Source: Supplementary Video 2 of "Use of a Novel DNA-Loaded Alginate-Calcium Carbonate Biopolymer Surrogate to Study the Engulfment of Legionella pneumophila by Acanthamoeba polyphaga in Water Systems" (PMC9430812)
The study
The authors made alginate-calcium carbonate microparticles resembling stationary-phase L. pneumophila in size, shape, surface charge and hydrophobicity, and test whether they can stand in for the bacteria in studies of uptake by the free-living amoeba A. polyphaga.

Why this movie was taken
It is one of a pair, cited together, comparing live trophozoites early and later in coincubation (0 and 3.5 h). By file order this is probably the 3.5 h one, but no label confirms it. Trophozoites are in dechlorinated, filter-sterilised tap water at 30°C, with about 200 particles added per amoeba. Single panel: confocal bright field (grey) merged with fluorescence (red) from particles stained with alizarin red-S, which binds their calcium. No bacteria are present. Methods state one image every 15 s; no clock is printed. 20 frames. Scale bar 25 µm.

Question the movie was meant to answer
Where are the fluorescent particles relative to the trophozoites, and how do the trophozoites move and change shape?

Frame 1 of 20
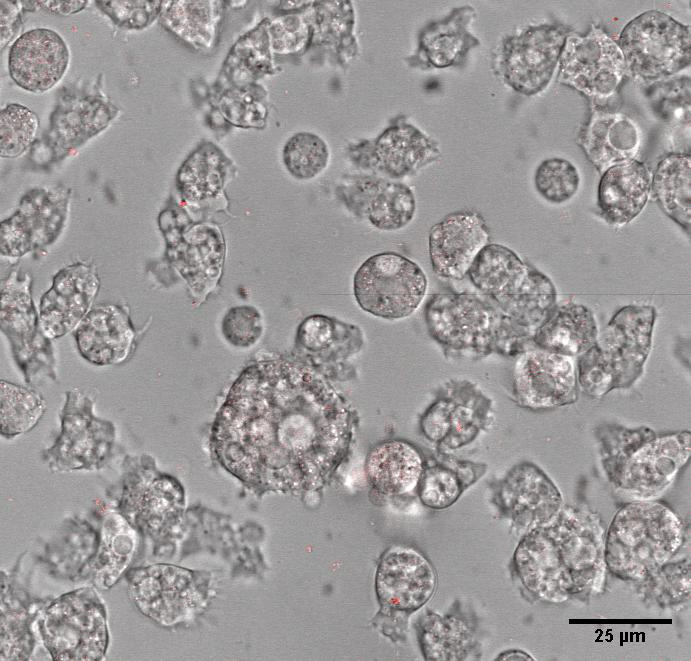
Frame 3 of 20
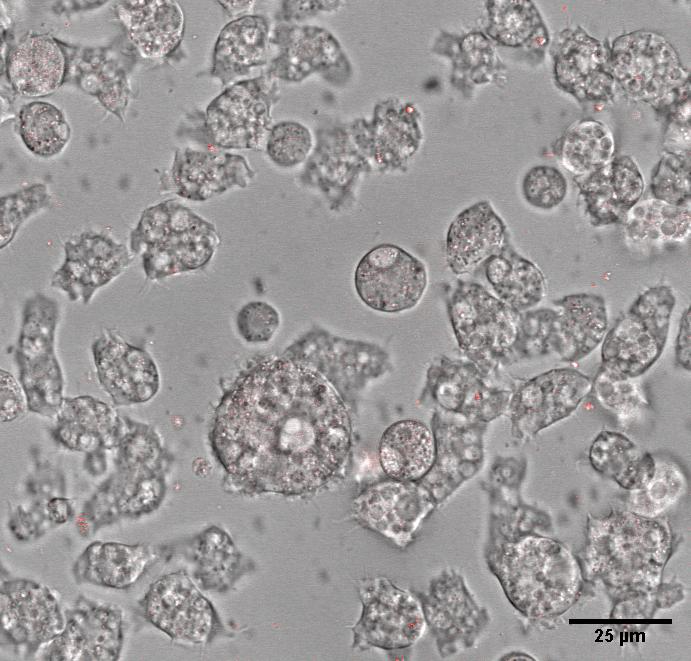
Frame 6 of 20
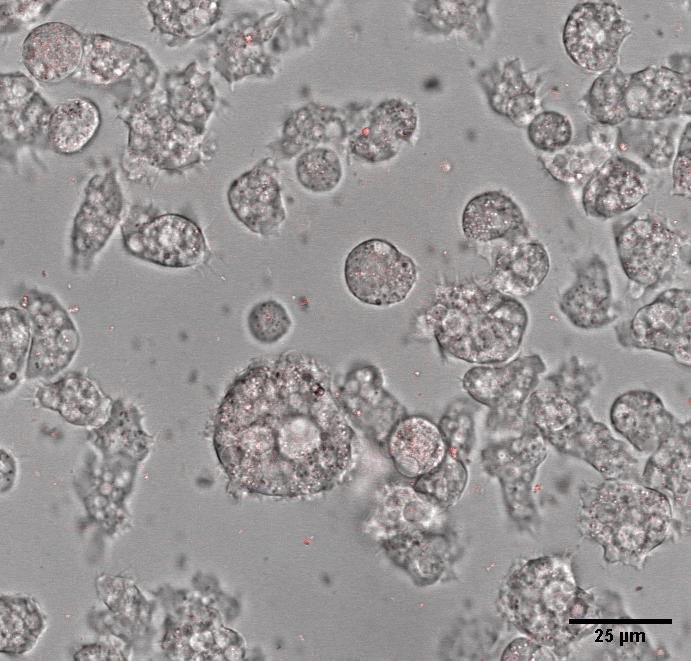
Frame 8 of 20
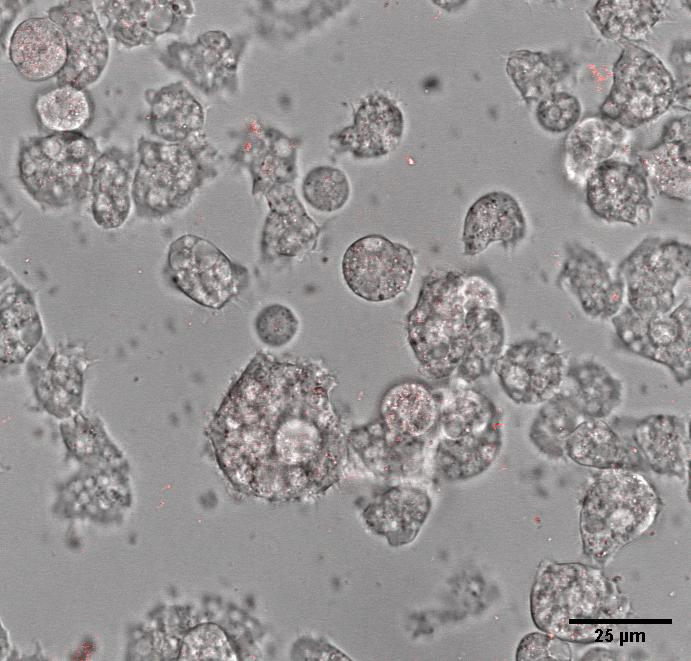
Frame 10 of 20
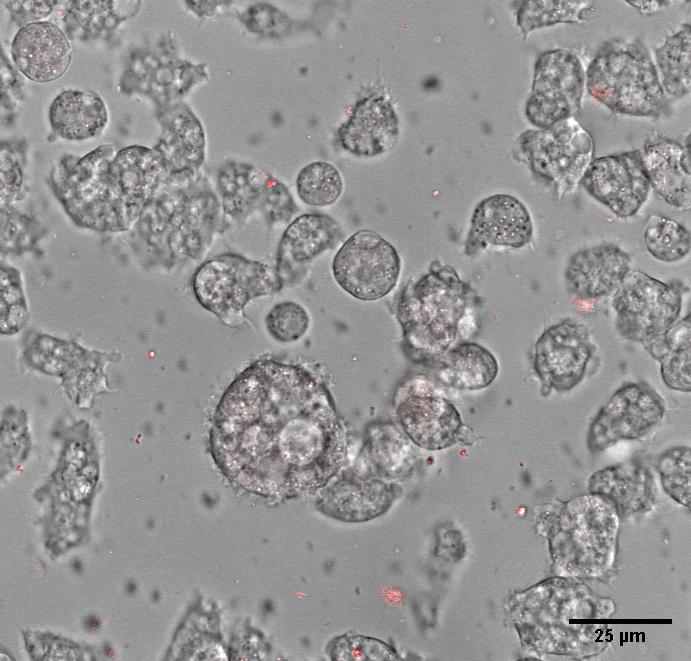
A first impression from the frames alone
In-plane particle clusters and dark defocused bodies become far more numerous during the movie. Seen: clusters go from roughly 10 to about 50 by eye, many outside cells, and dark blurred specks between cells also increase. Known: prolonged feeding should deplete free particles if uptake dominates. Inference: particles are settling, focus is drifting, or cells are dislodging or releasing them. Settling fits recent addition or disturbance and is awkward for a presumed 3.5 h sample, so any uptake count from one plane would depend on when it was taken.

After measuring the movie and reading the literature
Bright particle clumps multiply while feeding amoebae are filmed
In one short movie taken 3.5 hours into feeding, bright particle clumps in the imaged plane become about three times as numerous, both between and over the amoebae, so the number that seems to be left outside depends on which frame is chosen; why they appear was not tested.

What could not be tested comes first. There is no depth series, particle-only dish or handling record, so why clumps appear is unknown. What is seen is one movie of 20 frames.

In it, bright red clumps in the imaged plane rise from a mean of 15.8 in the first five frames to 46.4 in the last five. The trend holds at four thresholds but is weak at the lowest, which follows a rendering offset. By eye, clumps clearly between cells go from about 6 to 32-35, and about as many lie on or in cells at the end. The second half of the claim is weaker: dark blurred specks increase only 1.2- to 1.5-fold, without significance for the darkest.

The paper's 3.5 h panel is the same field and matches frame 3, near the low point. The statement that particles are almost exclusively inside trophozoites suits that frame better than frame 20. 

Gain change is unlikely: diffuse red in the giant cell shows no trend. Focus drift is harder to dismiss. One of three round cells keeps its edge and a fixed speck keeps its blur, but two of three cells lose contrast late as they move or meet neighbours, and the giant cell's rim changes.

If the rise is real supply, the clumps come from the liquid or from the cells. They are mobile: at most 6% have a neighbour within 4 px one frame later. Free and cell-associated clumps rise together, and one cell gains a large red cluster between frames 11 and 12, which favours arrival. Release is plausible, since extracellular DNA rebounds after 3 h and Dictyostelium ejects beads at about 61 min, but I identified no release event. My preferred inference is settling or drift, about 50%.

The other movies help little. At 0 h the number rises from 76 to 140 but the red area is flat. In s0004 the number hardly changes while area grows eightfold, so area alone does not mean more free particles. s0005 shows no rise.

That settling shapes the particle dose reaching adherent cells is known. What remains is a caution for this movie: one plane and one frame do not fix how many particles are left outside. A depth series with and without amoebae, with logged focus, would separate arrival, release and drift.

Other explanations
A. Early exocytosis, about 20%. For: extracellular surrogate DNA is lowest at 3 h and rises about 4 log by 6 h, read by the authors as exocytosis; Fig. 3 shows 1 trophozoite releasing a clump at 48 h. Against: cell-associated clumps rise too; 0 unequivocal release events found, though not every cell was tracked; the authors count only 2.9 free clumps per field at 12 h (field size may differ).
B. Focus drift, about 15%. For: 2 of 3 round cells lose edge contrast late (one 57 to about 26 after frame 13, one 68 to about 22 after frame 10; both move or meet neighbours, and the fit may have slipped); the giant cell's rim changes from frame 15; sharpness falls 6.85 to 6.39. Against: 1 of 3 keeps contrast 56 to 50, rim -37 to -32, halo 22 to 23, with the fit failing in frames 3-5, 11 and 17; a fixed speck keeps its blur (6.0 to 6.4 px), but may be dust in the optics. Sensitivity to z is uncalibrated.
C. Red gain or brightening stain, about 5%. For: s0004 red area rises eightfold. Against: no diffuse-red trend here.
D. Clumps carried or dislodged by crawling cells, about 10%: not tested.

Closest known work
Nearest opened: PMC9430812 (source): same dish; reports the DNA rebound over hours, not a rise within minutes in one plane. 
PMC3012653 (passages opened): settling and diffusion set the particle dose reaching adherent cells; same kind of confound, no amoebae. 
PMC5900056 (passages opened): Dictyostelium releases latex beads after a median 61 min, all within 4 h; makes release by 3.5 h plausible, but another amoeba, with tracked beads. 
PMC6351679: listed by search, not opened. 
What is left as new: the measured rise in this one movie, and that the published still comes from near its minimum.

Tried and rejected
Automatic inside/outside split: masks too generous (94% or more of the non-black 0 h frames masked), so free counts are by eye. Threshold 15: follows the offset. Common flow: only a broad excess at small displacements. s0002 frame 17 is black and excluded. Six literature searches were run; none returned an Acanthamoeba paper describing this rise, which is not proof of absence. The 15 s interval could not be verified from the frames.

